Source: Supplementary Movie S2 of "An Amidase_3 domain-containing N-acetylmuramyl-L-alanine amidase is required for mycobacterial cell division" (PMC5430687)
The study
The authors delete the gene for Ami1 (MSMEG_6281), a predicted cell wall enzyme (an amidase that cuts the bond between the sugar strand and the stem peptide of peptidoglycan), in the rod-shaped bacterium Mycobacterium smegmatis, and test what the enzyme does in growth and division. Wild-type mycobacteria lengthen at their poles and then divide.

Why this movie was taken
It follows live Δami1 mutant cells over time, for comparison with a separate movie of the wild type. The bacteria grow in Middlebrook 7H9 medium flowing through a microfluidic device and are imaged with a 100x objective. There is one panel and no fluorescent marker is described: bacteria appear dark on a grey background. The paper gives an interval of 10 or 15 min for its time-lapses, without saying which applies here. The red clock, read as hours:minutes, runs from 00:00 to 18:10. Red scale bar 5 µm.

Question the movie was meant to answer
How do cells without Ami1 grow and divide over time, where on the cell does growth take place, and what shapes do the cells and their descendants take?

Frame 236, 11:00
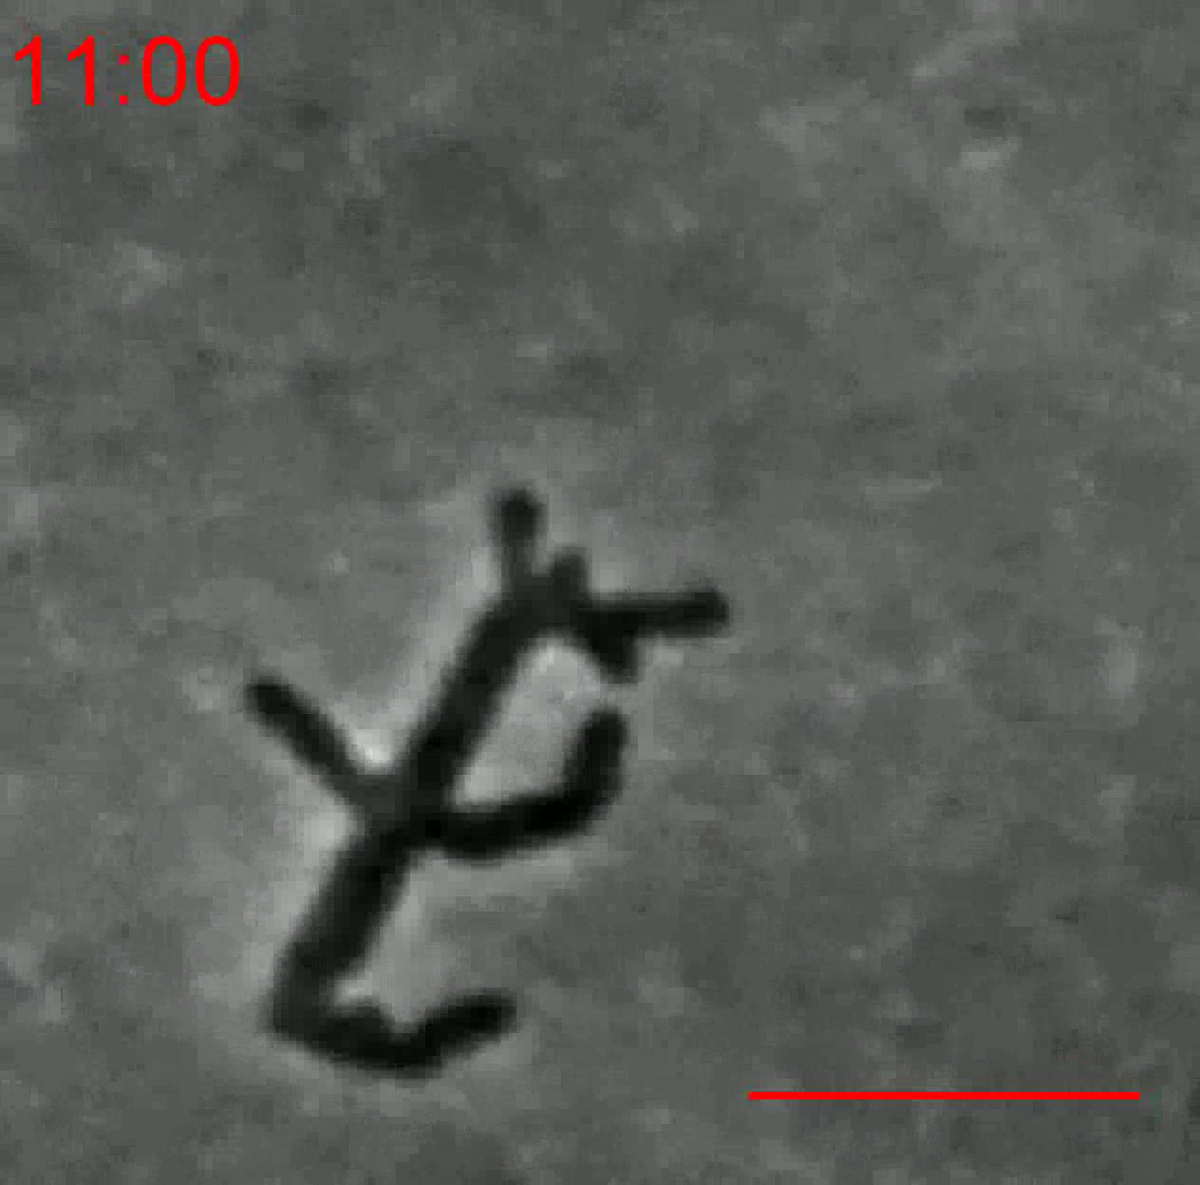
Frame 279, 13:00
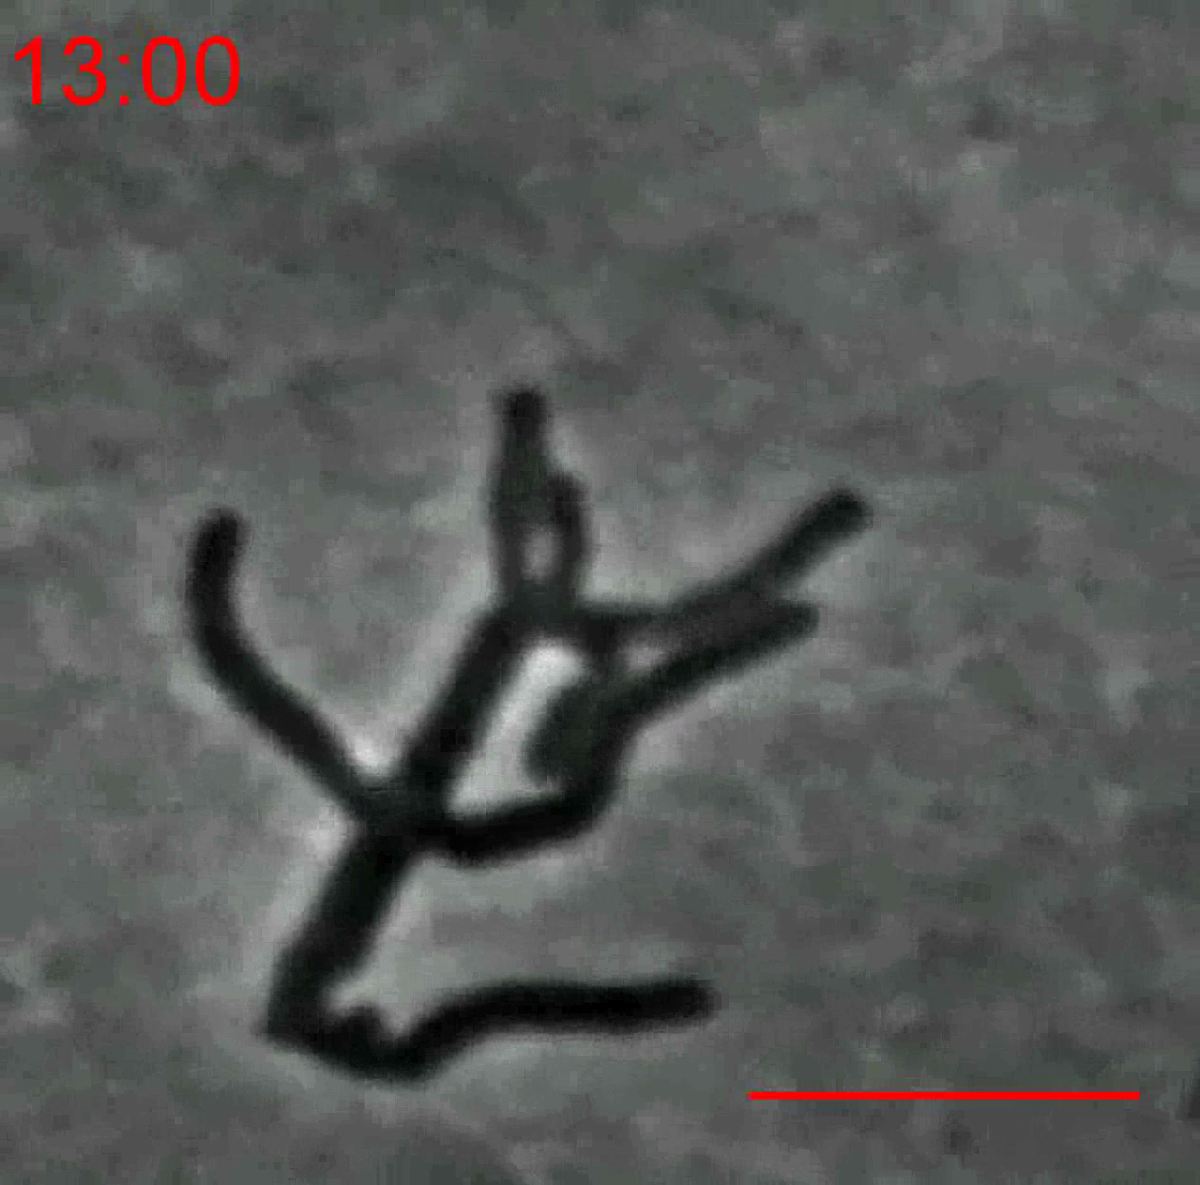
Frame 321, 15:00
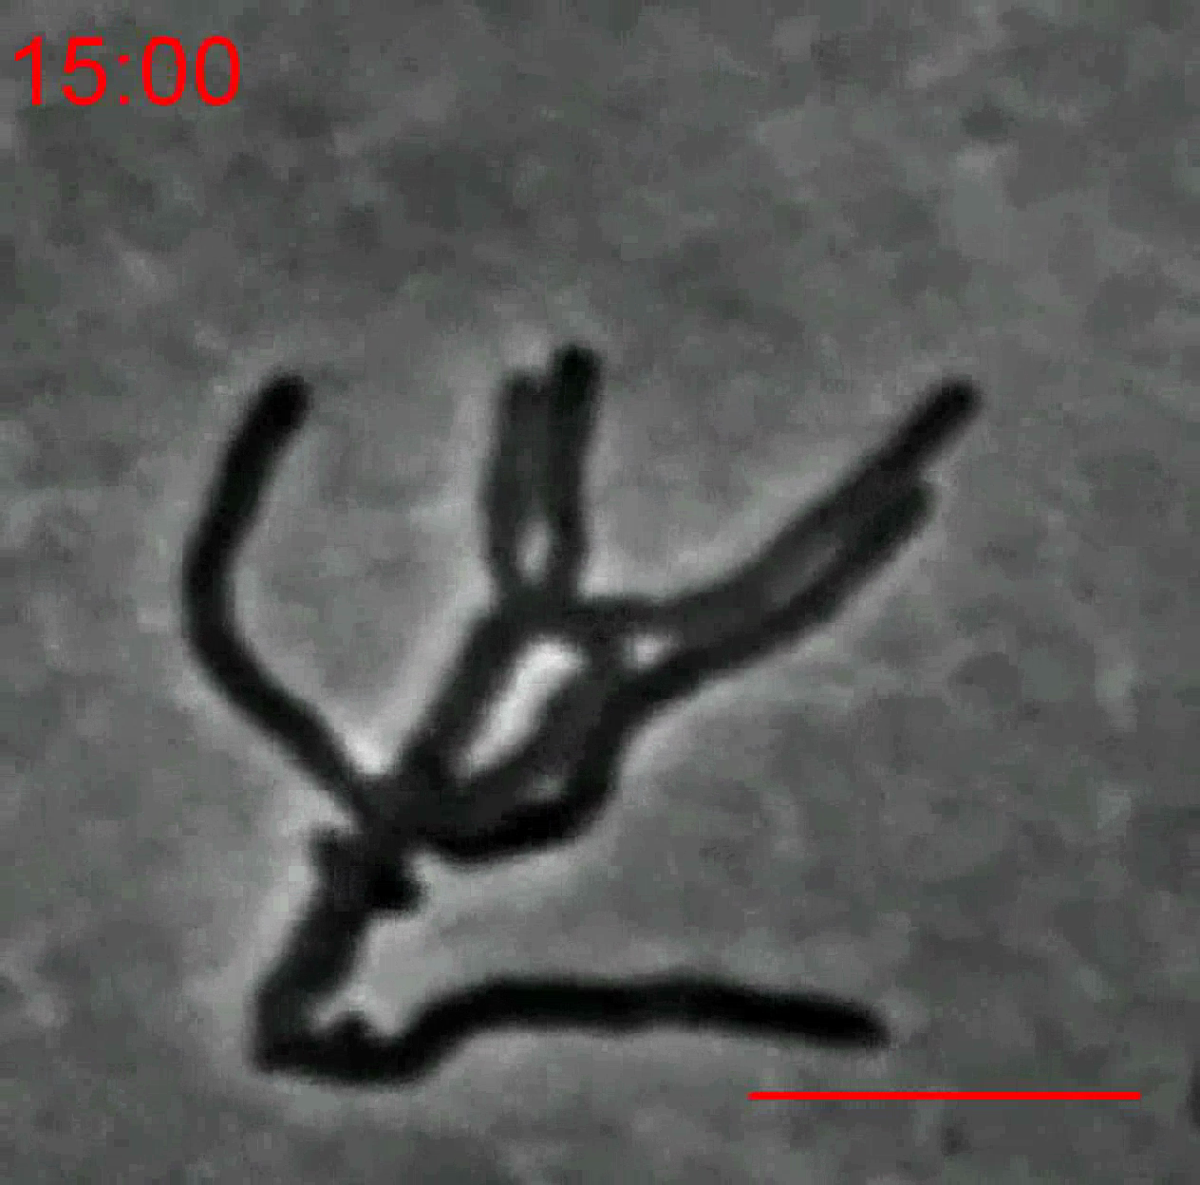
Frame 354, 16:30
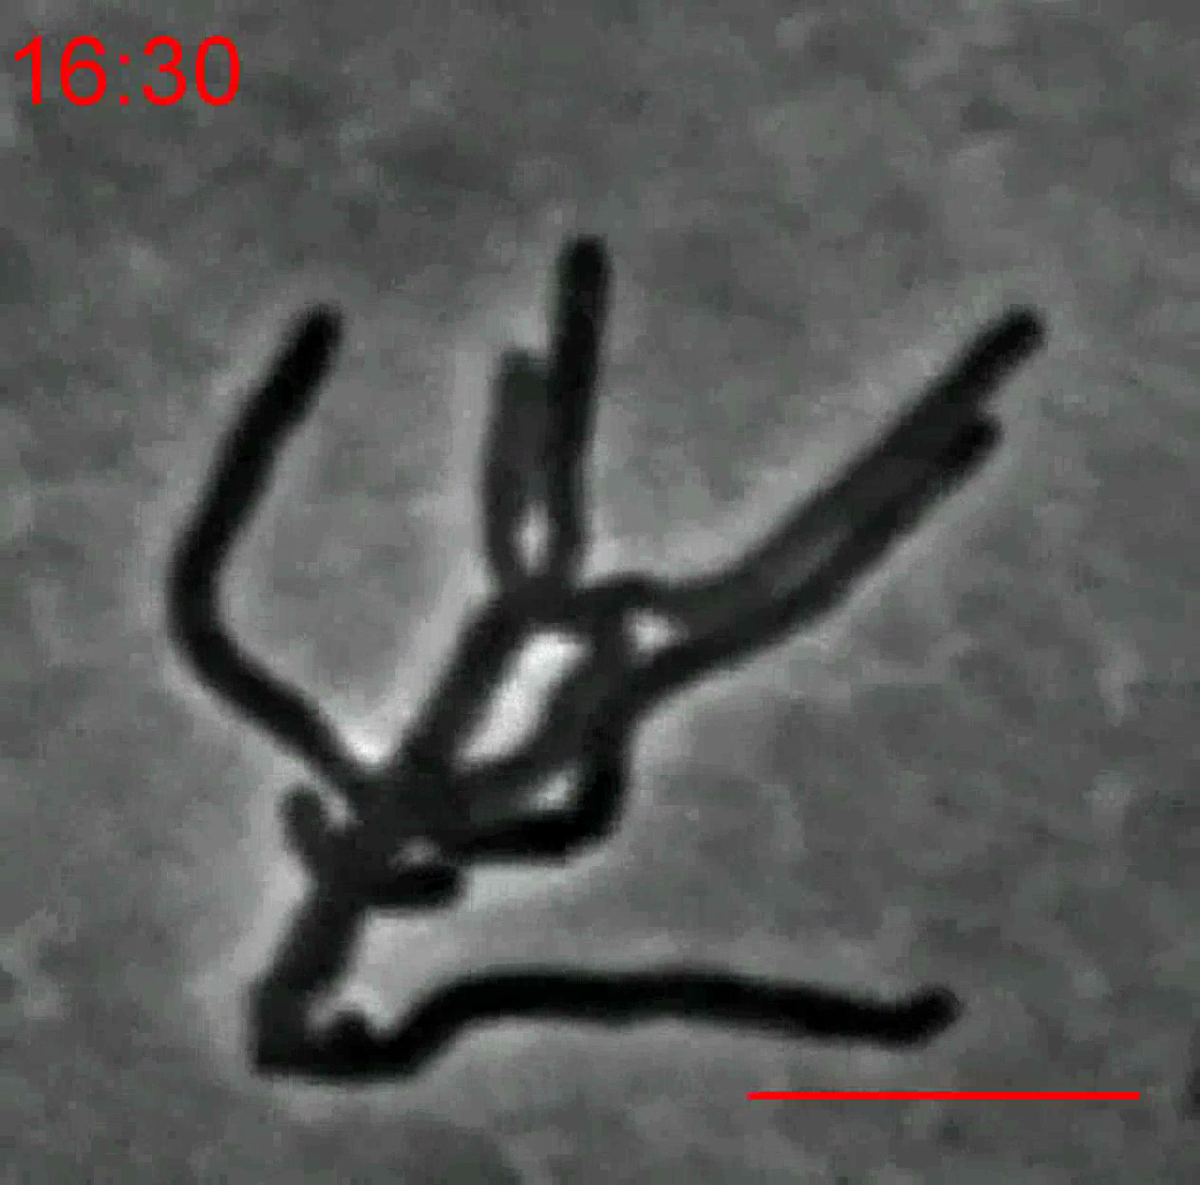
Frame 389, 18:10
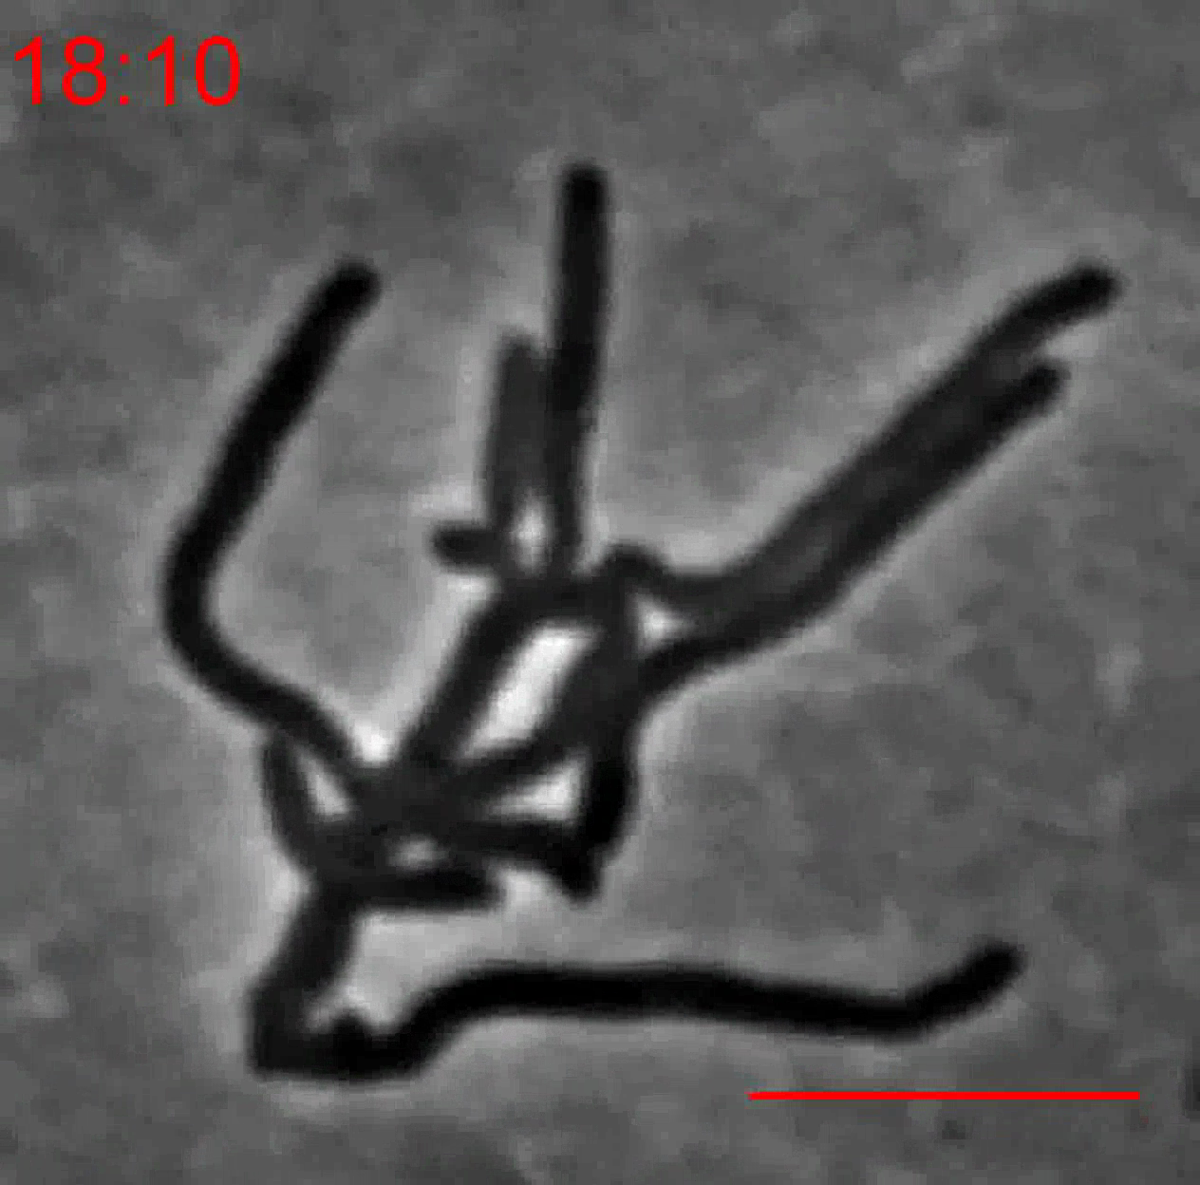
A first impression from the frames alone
Possible small lateral step in the trunk as the second bud pair appears. The notes call the trunk straight here. On the contact sheets, the lower trunk segment looks continuous with the upper one at 14:00. At 14:30 its end looks notched and offset by a few tenths of a micrometre, and afterwards it runs slightly steeper than the upper segment. The stub inside the kinked elbow seems to shift outward over the same 30 min. If real, the old trunk wall broke or hinged a little just as the buds emerged. That would be a delayed, incomplete division and not branching from intact wall. Wild-type sisters are known to part by a fast mechanical snap, so a weak snap many hours late would suggest that the mutant's septal wall does eventually yield. The shift is near the measurement limit, and the new buds could mimic a notch.

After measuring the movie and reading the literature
Mutant trunk bends slowly; no snap seen
In the one mutant cell filmed here, the notch that seems to open in the old cell body is the outline of two new buds, and the body itself bends slowly by several degrees over about five hours, with no sudden break detected between images taken ten minutes apart.

The first reader suspected that the old trunk of this Δami1 cell broke or hinged in one step as its second pair of buds appeared, meaning that the uncut septal wall finally snapped, many hours late. In the one joint available, the pixels support a bend but not a step. Two tests the claim needs could not be made: there is no septal marker, and a break that moves nothing between 10-min images would be invisible.

The notch is the buds. Both edges of the trunk move outwards by about 20 px at a single axial station between 14:00 and 15:00, while the body below and the neck above hardly change. Enlarged images show two tips leaving one transverse plane in opposite directions.

Beneath this is a real, slow movement. Against the upper trunk, the stub in the elbow shifts about 11 px (0.14 µm) and the lower axis turns from about 30° to 21°. Because the axis was at 26-29° in much of the earlier film, the net turn may be nearer 6°. The stub starts to move at about 13:00-13:20, before the buds show. A two-slope ramp fits far better than a step, and no extra stub step remains at bud emergence. The method would have seen one: artificial shifts of 0.05 µm and turns of 3° were recovered. A few local estimates differ from zero, but most run opposite to the drift and the other is only 0.01 µm.

One further mutant joint, in Movie S4, swings by over 30° beside a DivIVA-marked node with a new bud, over several frames but with a faster phase of 8° in 15 min. Figure 3 stops before that moment. The sign is not specific: in wild-type Movie S1, new poles grow past each other on opposite sides of a joint, and one measured segment turns slowly too. The paired tips may therefore be two sisters' new poles at a septum that has parted without a V, a 'straight' outcome already described for M. smegmatis. What supplies the force is untested.

The paper reports septal buds and branching but, in the text and figures examined, no joint mechanics; Figure 4 was not opened as an image. Branching next to unresolved septa is known from RipA depletion. What is left as new is one small, slow bend that began before its buds, in one cell.

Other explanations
1. Delayed, incomplete division by a weak snap (first reader): about 0.04 as a sudden event that moves the pieces. Against: no step at 0.05 µm sensitivity.

2. Slow or already completed 'straight' separation, with sisters' new poles sliding past each other as at wild-type joints: about 0.35, compatible with the bud-outline account. For: opposite tips at one plane and lower piece displaced left; in S1 frames 17-31 joints look alike and one segment turns about 9° in 2 h (-6.7° to +2.1°; coarse pixels, stage rotation not removed). Unresolved: phase images cannot show a septal gap. Not tested by a marker.

3. Push by the branch growing inside the loop, which merges with the junction at about 14:00-14:10: about 0.2 as contributor. Against: bending begins before contact.

4. Pull or friction from the long lower outgrowth, or stub growth altering its template: about 0.3 as contributor. The lower-axis fit, which does not use the stub, also drifts.

5. The buds are the inner branch's tip crossing the trunk: about 0.05. Two tips grow in opposite directions from one plane.

6. Drift, focus or splice: about 0.03. Motion is relative to the upper trunk; the near-adjacent frames 250/251 and the defocus at 10:50 lie outside the window.

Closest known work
Nearest: PMC4999543 (passages opened): M. smegmatis sisters separate in about 10 ms, usually as a V on a hinge, sometimes 'straight' and still aligned when rotation is resisted. Same: sisters can stay aligned at a joint. Differs: fast, not a mutant, no buds.

PMC2262848 (passages opened): RipA depletion gives branched, septate chains; 91% (203/223) of branches start directly adjacent to septa. Same: branching at unresolved septa. Differs: other hydrolase, no bend measured.

PMC5430687 (source, opened): septal DivIVA buds in Δami1; no joint kinetics found.

PMC7064781 and PMC12338722 (openings in search only, not opened): Ami1 dispensable for M. tuberculosis division in vitro; TapA loss disrupts division.

Left as new: only the slow bend, and its start before the buds, in 1 joint.

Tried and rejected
Background registration in two bands disagreed by several px as colony and halos grew, so the upper trunk was the reference. Consecutive-frame patch tracking lost the elbow and outgrowth patches; a fixed-template tracker replaced it. Axial displacement from the upper-trunk patch is unreliable along a featureless rod and was not used, although it suggests lengthening. Trunk widths depend on a fixed threshold and were not used. In the second tracker the axis angle is noisy (1-7°) and blind to a pure shift, so angles come from checks. S1 angles before frame 17 are unstable. Not run: step test on S4 or on a true wild-type snap, so the only positive controls are injected ones.

